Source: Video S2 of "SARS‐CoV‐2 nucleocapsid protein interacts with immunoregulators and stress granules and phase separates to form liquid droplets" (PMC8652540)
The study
The authors express the viral nucleocapsid protein (NCAP) in A549 human lung carcinoma cells, look for the host proteins it binds, and test how it relates to stress granules, which are cytoplasmic RNA-protein foci that cells can form under stress.

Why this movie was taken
It is one of three live-cell movies of arsenite-stressed cells, showing GFP-NCAP alone, RFP-G3BP1 alone, and both together. This one is RFP-G3BP1 alone. G3BP1 is a host stress granule protein; here it is fused to RFP (red) and expressed by transfection for about 24 h. Single red channel, one panel, laser scanning confocal, 60× oil objective, 37 °C. Arsenite was 100 µM for 1 h in the study's other experiments; the dose and timing for this movie are not stated. The methods give one image per second for 30 min, but the file has 133 frames and no clock, so the real interval and duration are unsure. No scale bar. In the last frame only a strip at the top contains image; the rest is black.

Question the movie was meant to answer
How is RFP-G3BP1 distributed in arsenite-treated cells, and does that distribution change over time?

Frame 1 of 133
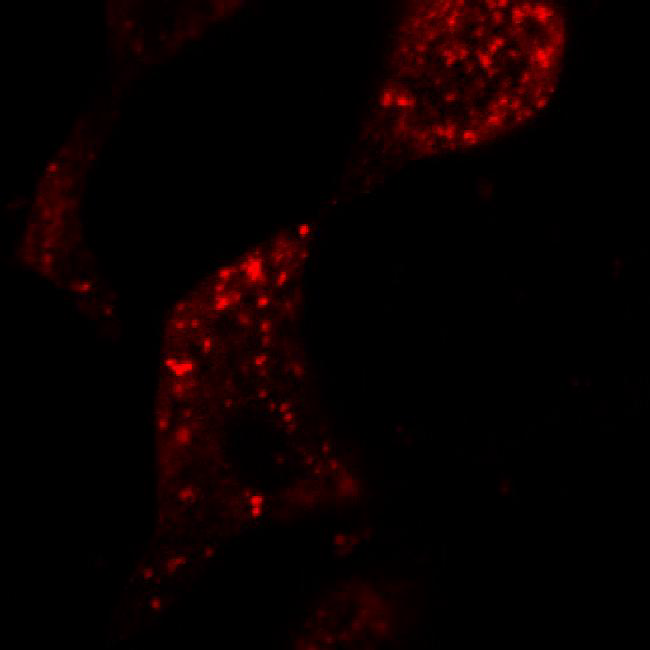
These are A549 lung carcinoma cells carrying RFP-G3BP1, a tagged version of the host RNA-binding protein that scaffolds stress granules. From other work, arsenite causes oxidative stress that activates the kinase HRI, which phosphorylates eIF2α and stalls translation (PMC9810206). Ribosomes then run off, and the exposed mRNA binds G3BP1 and condenses with it into granules. The movie is listed as G3BP1 alone, but the study's GFP-NCAP movie shows these same cells: it is the G3BP1 channel of cells that mostly also make the viral protein, so it is not a virus-free control.

RFP-G3BP1 is already punctate at the start. In the central cell, many foci, some touching in irregular clusters, sit in a dim diffuse cytoplasmic pool around a dark oval, probably the nucleus. The rounder neighbour is crowded with foci. Both are rich in GFP-NCAP, and their main foci hold both proteins; the dimmer outer cells have almost no NCAP and fewer visible foci, so G3BP1 dose and NCAP level cannot be separated.

The foci fit stress granules, but there is no pre-stress image, and overexpressed G3BP1 can nucleate granules by itself. In other work NCAP can block arsenite granules (PMC8147577) or form atypical foci with G3BP1 (PMC11510332). Acidic lysosomes are a weaker fit, since they would quench GFP.

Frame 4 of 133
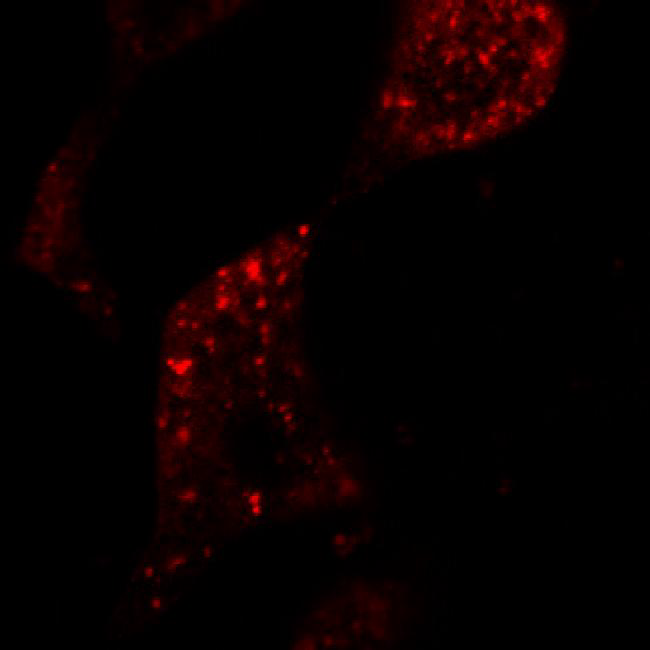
The RFP-G3BP1 foci hold their arrangement over these few frames, so the cells already have a standing population of assemblies and are not visibly building or dissolving them. In the central cell, the V-shaped cluster at the cell edge, the stacked foci beside the presumed nucleus and the row above it all keep their neighbours. Individual foci shift only slightly, and the small changes in cluster outline are no larger than the frame-to-frame flicker, so they do not show fusion or splitting.

Such restricted movement is expected of large RNA-protein assemblies caged by cytoskeleton and organelles, though lysosomes or aggregates could also stay put this briefly. A steady focus need not be static inside: in other work, G3BP1 exchanges between granule and cytosol within seconds, which leaves total brightness unchanged and would need photobleaching to detect. In the rounder neighbour, foci are too crowded to follow individually.

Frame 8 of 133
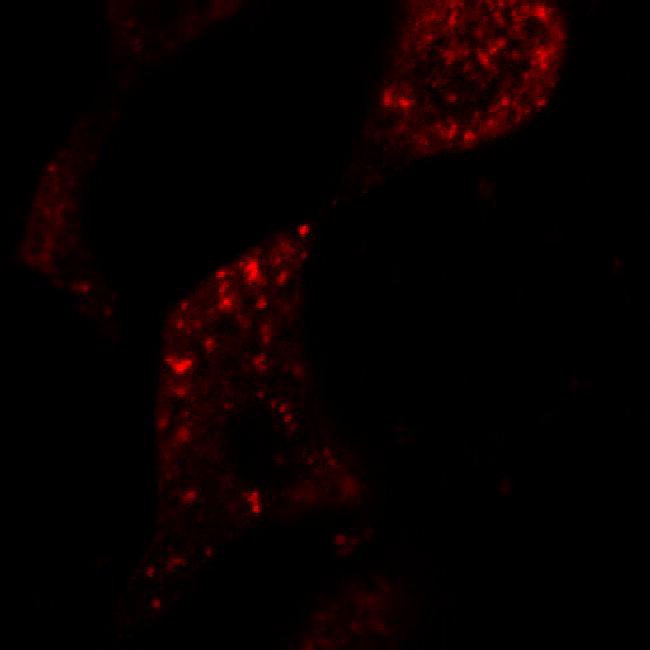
The G3BP1 assemblies hold their arrangement while the cells fade. The central cell keeps the same foci in the same places, but by frame 8 its mean RFP-G3BP1 signal is about a fifth below frame 1, foci and diffuse pool falling together. GFP-NCAP in the same cells is unchanged, so this is almost certainly bleaching of RFP: dissolution should feed the pool, and condensation should drain it into brighter foci.

Local rearrangement is the most the cell shows. Near its upper edge, a short stack of foci looks more like a continuous chain by the end, in NCAP as well as G3BP1, probably because neighbours jostle; they do not merge into one larger body. The V-shaped cluster keeps its notch instead of rounding up. A freely flowing droplet would be expected to relax toward a sphere, so the lobes may be separate granules held side by side, or material too viscous to relax this quickly. Because the frame interval is uncertain, this may be only seconds, too short to rule out slow fusion.

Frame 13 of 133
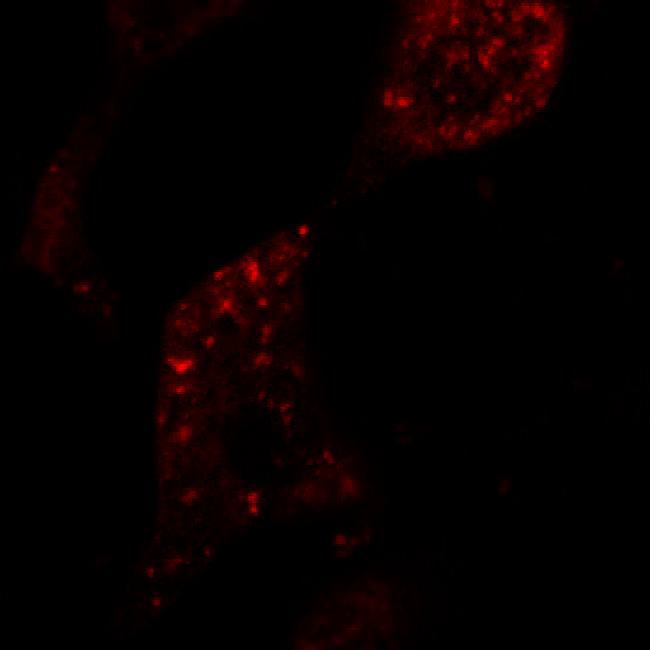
The central cell rearranges some of its G3BP1 assemblies locally while keeping the overall population. Near its upper edge, the chain described earlier opens: the middle link fades around frame 11, leaving one focus at the cell margin and a broader, angular cluster deeper in the cytoplasm. GFP-NCAP shows the same opening, so the shared assembly itself changed and this is not only RFP being lost. The neighbours were probably touching without being joined, though a connecting piece may have left the thin optical section.

The small rounded area with little signal beneath that cluster has been there since frame 1 and also lacks NCAP, so nothing new has moved in. It is probably a vesicle or other organelle that excludes both proteins and shapes where the foci can sit; the unlabelled organelle cannot be identified here.

Elsewhere the V-shaped cluster and the stacked foci below the presumed nucleus stay in place. Foci and diffuse pool continue to dim together while NCAP holds steady, which fits RFP bleaching, with no good evidence of dissolution.

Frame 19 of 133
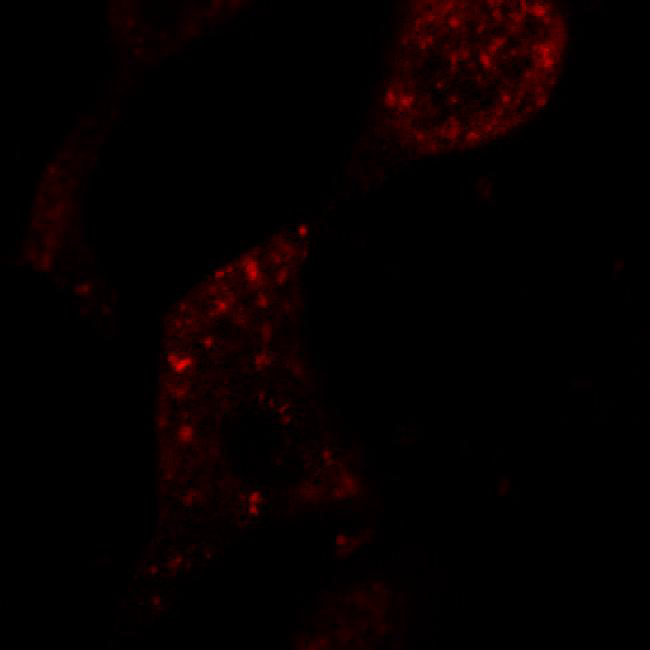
The central cell keeps its overall population of G3BP1 assemblies while individual foci change in different directions, as expected of local remodelling or movement, with no cell-wide switch to assembly or dissolution. The angular cluster near the upper edge gradually loses its bright core and looks like a looser group of dim foci, in NCAP too. The focus just below the V-shaped cluster fades to a blur in RFP, yet GFP-NCAP still marks it as a compact spot. That assembly has therefore stayed in the section, and only its G3BP1 signal is weak or poorly recorded. A patch farther down the same side becomes more compact, also in NCAP; it could be a granule condensing, or tilting into the section.

The V-shaped cluster still has its notch, so its lobes have resisted coalescing for longer, which further favours tethered or viscous granules, or solid aggregates, over freely flowing droplets.

Cell-wide dimming is no longer slight: the central cell has lost nearly 40% of its starting RFP signal, foci and pool alike, while GFP-NCAP is unchanged. Bleaching explains that, and the pool gains nothing as foci fade.

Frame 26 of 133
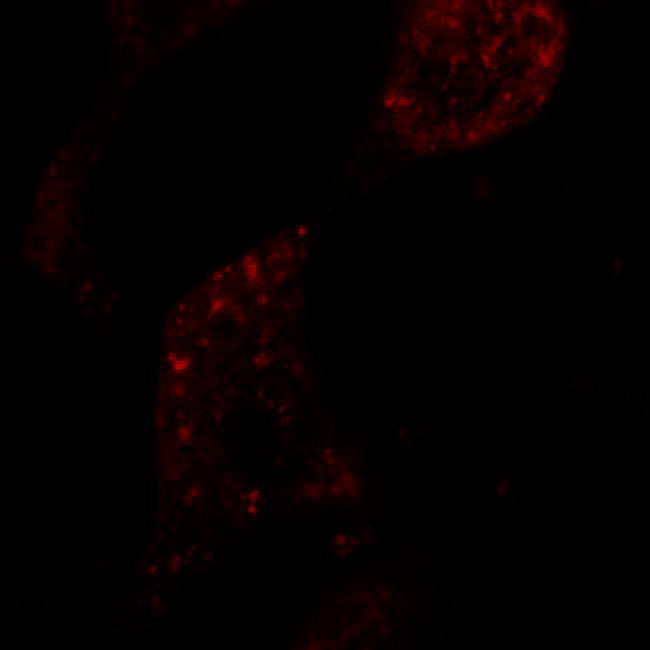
The central cell keeps its population of G3BP1 assemblies, and some of the changes noted at frame 19 reverse, so they were probably not lasting formation or loss of granules. From about frame 23 the angular cluster near the upper edge regains a compact core and extends an arm around a signal-poor pocket. NCAP also regathers there, so the shared assembly reorganised or turned within the section. The blurred focus below the V-shaped cluster becomes distinct again in RFP; NCAP had marked it throughout. The patch farther down dims in absolute terms but keeps its contrast with the cytoplasm, so its compact state has persisted.

The pocket under the angular cluster, and a similar one ringed by G3BP1 in the rounder neighbour, also exclude NCAP. That fits foci packed around organelles, though these remain unlabelled.

The V-shaped cluster has a shallower notch but still looks lobed, so coalescence is not established. Foci and diffuse pool dim together while NCAP brightness and sharpness hold, which points to RFP bleaching and away from focus drift; dissolution should return G3BP1 to the pool.

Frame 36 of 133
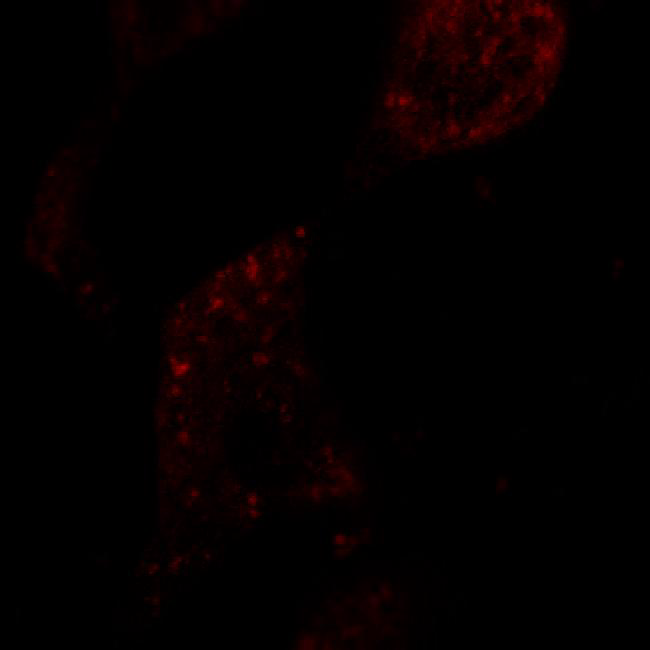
The central cell still keeps its G3BP1 assemblies as a standing population, and its V-shaped cluster now argues more clearly against coalescence. The notch that looked shallower at frame 26 is distinct again by frame 36, so that shallowing was probably a change of tilt and not the start of fusion. Lobes that stay in contact this long without merging fit tethered or viscous granules, or solid aggregates.

Below the presumed nucleus, the irregular stack resolves into a few separate foci. The small foci along the nucleus's upper side become faint in RFP, but NCAP in that row stays bright and sharp, so the assemblies are still there and only their G3BP1 signal has weakened. The arm of the angular cluster breaks into spots and the pocket beneath it loses its clear rim, as expected if granules and organelles shift past each other, though part of this may be the failing signal.

Foci and diffuse pool dim together, again without G3BP1 visibly returning to the cytosol and with NCAP steady, so RFP bleaching explains the loss better than disassembly.

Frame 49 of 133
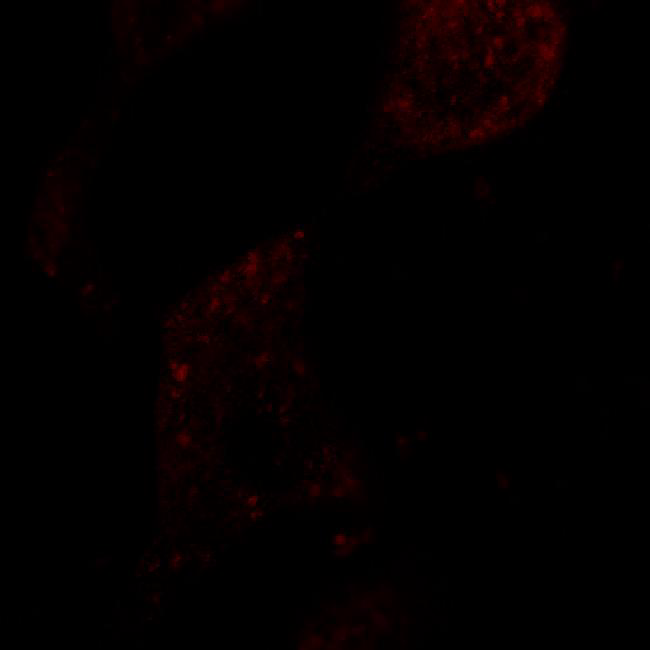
The central cell still holds its standing population of assemblies, but the RFP on G3BP1 is now two-thirds bleached. The broad focus above the presumed nucleus and those behind the upper edge fade to blurs, and the diffuse pool weakens with them, in every cell. GFP-NCAP keeps nearly its full brightness, and its foci along that edge stay sharp, so neither a focus shift nor hidden granule loss is needed. Most spots outside the cells barely dim, so detection itself has not fallen much. The one faint pair outside the cell that becomes easier to see by frame 49 does so alone, and has probably moved into the section. The small foci above the nucleus flicker in RFP while NCAP marks them steadily.

The V-shaped cluster changes outline but remains notched, and the stack below the nucleus stays as separate foci, so neither has coalesced.

In the rounder neighbour, two adjacent foci at the margin stay distinct until about frame 47, then blur into one patch. NCAP loses them too while other NCAP foci in that cell stay sharp, so this is a local change: the granules loosened or left the section. It does not look like fusion.

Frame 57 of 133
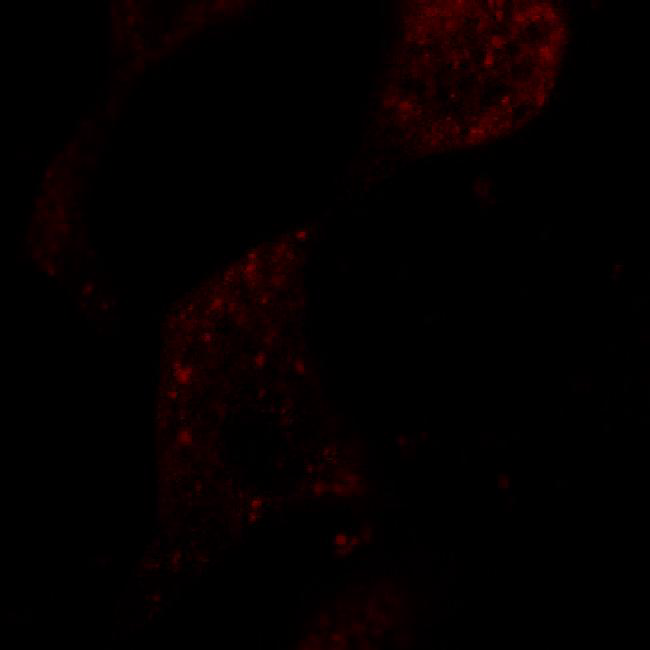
The cells brighten after a minimum at frames 52 to 53, but the assemblies themselves do not change. By frame 57 the central cell has gained about a third over its minimum, which is only a small part of what it lost since the start. Foci and diffuse pool rise together, in a jump around frame 56, in all the cells and in spots outside them. GFP-NCAP neither brightens nor sharpens, so a focus shift is unlikely; RFP excitation or detection was probably raised. The earlier dimming therefore remains bleaching that was not undone. Recondensation should instead draw G3BP1 out of the cytosol, and new synthesis would not reach debris outside the cells.

The same assemblies are seen in their former places. The focus above the presumed nucleus and one near the cell's opposite edge look compact again, while a small focus above the V-shaped cluster becomes distinct from about frame 53. The V-shaped cluster is still lobed and the foci below the nucleus remain separate, so no coalescence is evident. The assemblies had persisted while faint, as their NCAP shows, which weakens the case for hidden granule loss.

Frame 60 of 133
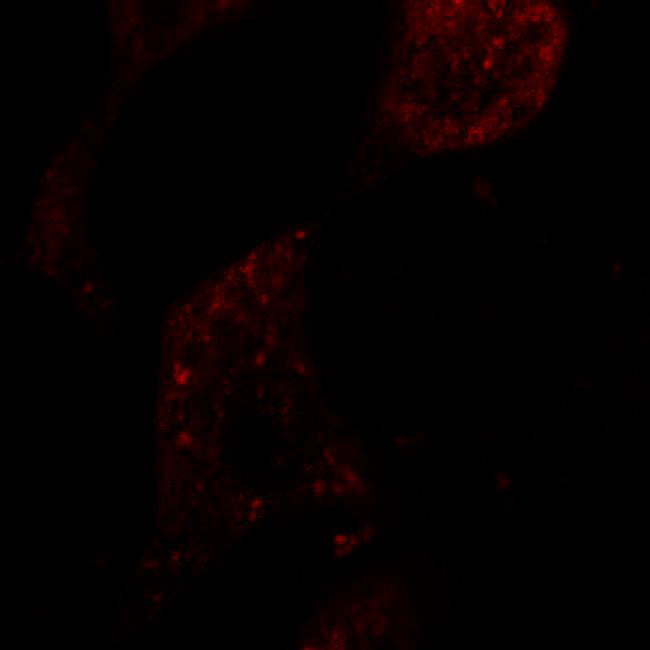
The cells brighten further, by about a fifth, while their G3BP1 assemblies stay where they were. The rise comes mostly at frame 59, in every cell and in the spots outside them, with GFP-NCAP unchanged, so it is again probably stronger RFP excitation or detection and reports no assembly. Individual foci look softer or clearer in RFP: the small focus above the V-shaped cluster softens, while the dim group beside the lower end of the presumed nucleus resolves into elongated foci. NCAP shows nearly the same set of foci at frames 57 and 60, so these are mostly changes in how well G3BP1 is detected. The V-shaped cluster still shows two lobes.

The rounder neighbour's tapering process, which points toward the central cell's tip, becomes easier to see from frame 59. NCAP fills that process with the same shape and brightness before and after, so dilute G3BP1 in an existing extension is now detected and nothing has grown out. NCAP also runs as a thin thread from the process to the central cell's tip. The two cells therefore touch, or are joined by a fine bridge that this resolution cannot prove; no G3BP1 is seen passing between them.

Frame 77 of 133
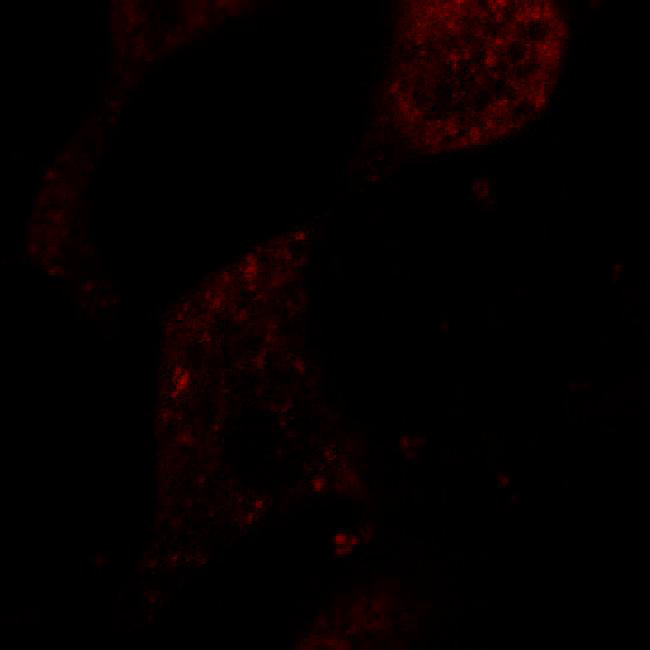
The central cell keeps most of its G3BP1 assemblies but remodels several locally, and NCAP now confirms that these changes are real. The compact focus above the presumed nucleus lasts until about frame 69, then breaks up into a faint patch by frames 74 to 77, in both proteins. Beside the nucleus's lower end the elongated foci blur, and one compact focus stands out there from about frame 69, again in both. The patch on the flank below the V-shaped cluster weakens gradually. Because these opposite changes occur while other NCAP foci stay sharp, they fit granules moving through the section, or forming and loosening one by one, better than a focus shift or coordinated disassembly. So few granules would not raise the diffuse pool visibly.

RFP brightness peaks near frame 61 and then falls again as bleaching resumes. Of the spots outside the cells, one pair clearly brightens and the rest hold steady, which also speaks against a general focus change.

The V-shaped cluster creeps a little along the cell edge, away from the tip, and looks narrower and uneven, without clear rounding.

In the rounder neighbour, several rounded pockets lacking G3BP1 become clearer by frame 77. Similar pockets were already plain in NCAP, so they are probably lasting vacuoles or other organelles, with no sign that they enlarged.

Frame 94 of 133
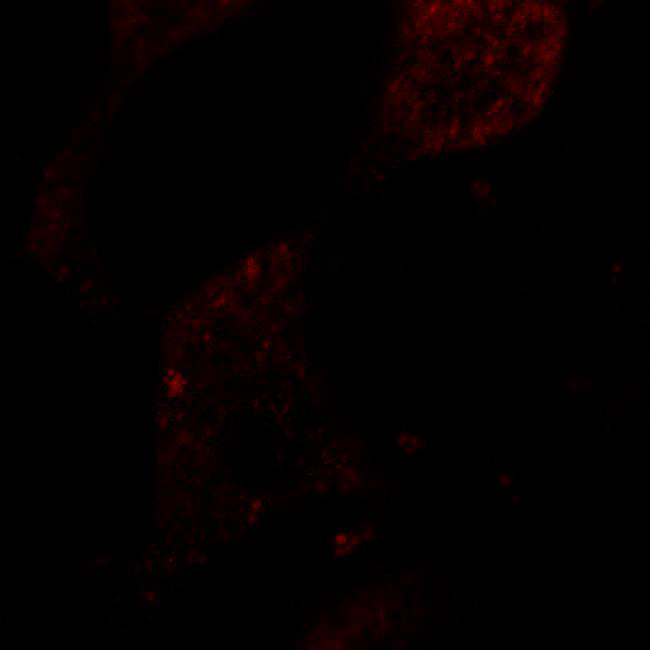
The central cell moves at least one assembly over a noticeable distance. The focus at its tip, which had only crept, runs inward along the upper edge toward the angular cluster: most of the path is covered in about four frames, 86 to 90, with a slower drift to frame 94. Its NCAP travels exactly with its G3BP1, so a whole assembly has moved. NCAP also shows the thin cell tip staying extended throughout, so the tip did not retract. The focus was probably carried by a motor or by local cytoplasmic flow.

The compact focus beside the nucleus's lower end fades between about frames 81 and 91, in NCAP as well and while NCAP foci close by stay sharp. Bleaching cannot explain that: it dissolved, split into smaller foci or moved vertically out of the section.

The V-shaped cluster becomes a broader clump without an obvious notch in RFP, but NCAP resolves it into several small foci packed together. It is therefore opening into a group of tethered granules, and it is not coalescing.

The neighbour's signal-poor pockets become less distinct in RFP as its signal bleaches; in NCAP they remain, so the organelles are still there.

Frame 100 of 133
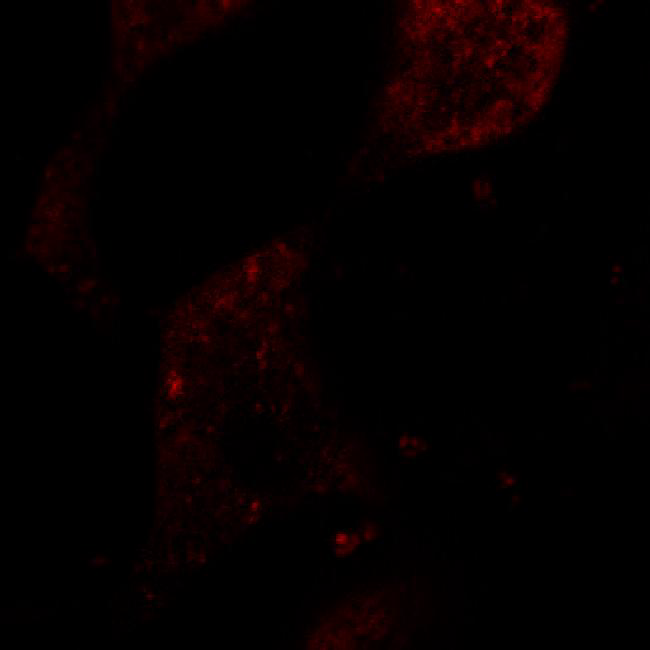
The central cell keeps its main G3BP1 assemblies, and the one that moved inward from its tip has stopped. That focus stays near the angular cluster from frame 94 to 100, without joining it. In RFP its edge blurs into a broader patch by the end, but its NCAP stays compact, so G3BP1 is unlikely to be dispersing. A brief run followed by a pause fits episodic motor transport or a local flow.

The V-shaped cluster looks narrower again in RFP, and NCAP still shows it as several small foci packed together, so the broad clump at frame 94 was not coalescence toward a sphere.

From about frame 99 the cells brighten, by roughly a third within two frames. The diffuse pool rises, which alone might suggest granules releasing G3BP1. However, the main foci, the neighbouring cells and the spots outside them rise too, while GFP-NCAP is unchanged in brightness and sharpness. RFP excitation or detection was probably raised again. The rounder neighbour's signal-poor pockets look sharper for the same reason; in NCAP they never faded.

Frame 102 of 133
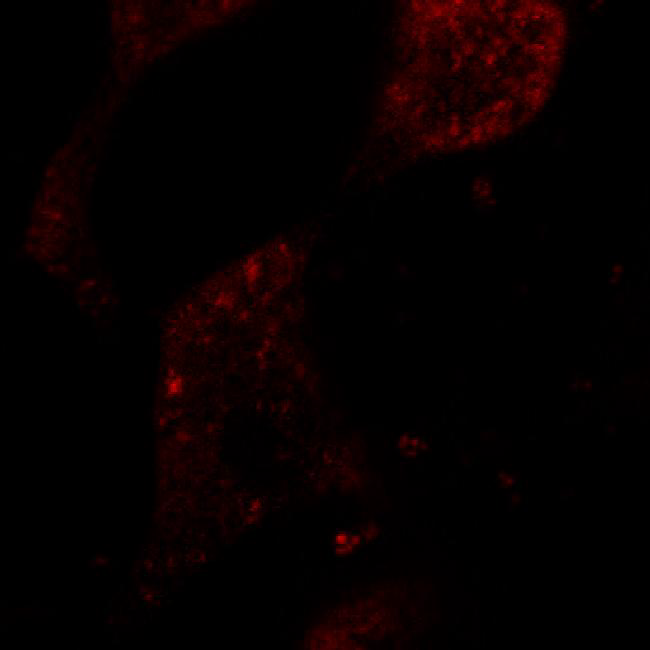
The cells gain about another fifth in RFP-G3BP1 signal over these two frames, completing the jump that began near frame 99. GFP-NCAP again does not change, so stronger excitation or detection is likelier than any move of G3BP1 between granules and cytosol.

The central cell keeps its assemblies in place. The focus that had travelled inward from the tip looked like a broader patch at frame 100, and by frame 102 it is a small compact spot at almost the same position on the upper edge, still separate from the angular cluster. Its NCAP was compact throughout, so the blur was poor recording of a weak signal, and G3BP1 had not dispersed into the cytosol.

The V-shaped cluster looks slightly more compact, but this is within its earlier fluctuations and does not show coalescence. The rounder neighbour's tapering process is again better defined, as dilute cytoplasmic G3BP1 there is detected more clearly; no G3BP1 visibly crosses to the central cell.

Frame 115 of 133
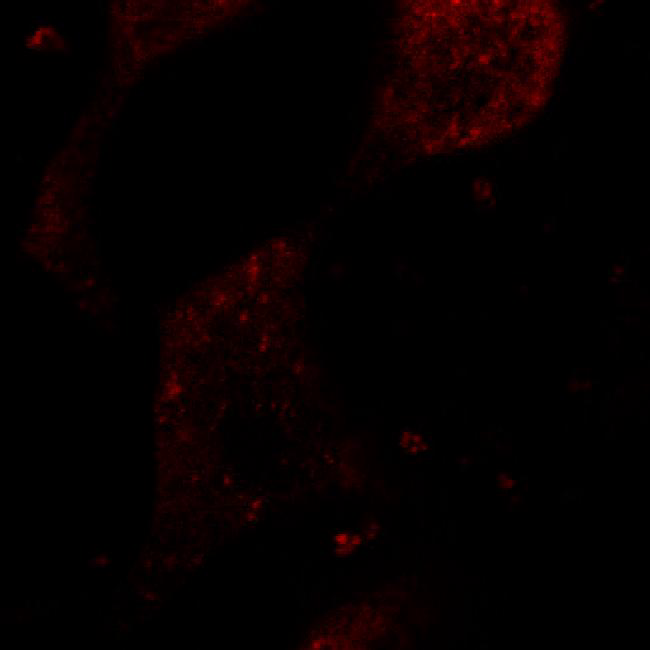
The central cell keeps most of its G3BP1 assemblies, but the V-shaped cluster loses its bright core and becomes a dim, uneven streak along the cell edge by frames 113 to 115. Its G3BP1 falls relative to the diffuse pool, while NCAP remains a bright group of small foci that covers somewhat less area. Some of the cluster has therefore probably left the section or scattered, but the cluster survives, and it does not round up.

On the far side of the presumed nucleus from the compact focus that faded earlier, another focus becomes distinct from about frame 109 to 113, next to a signal-poor pocket. It brightens in both proteins while the rest of the cell slowly dims, so it is a real local change: a granule entering the section or a small new assembly. Opposite changes like these argue against cell-wide dissolution.

The focus that travelled from the tip is still parked on the upper edge, separate from the angular cluster, so the earlier run was a single episode followed by a long pause.

A signal-bearing body enters beyond the outer cell from about frame 107 and keeps shifting, vanishing and changing outline. It carries almost no NCAP and is probably a floating fragment, showing that bright spots here are not all granules in living cytoplasm.

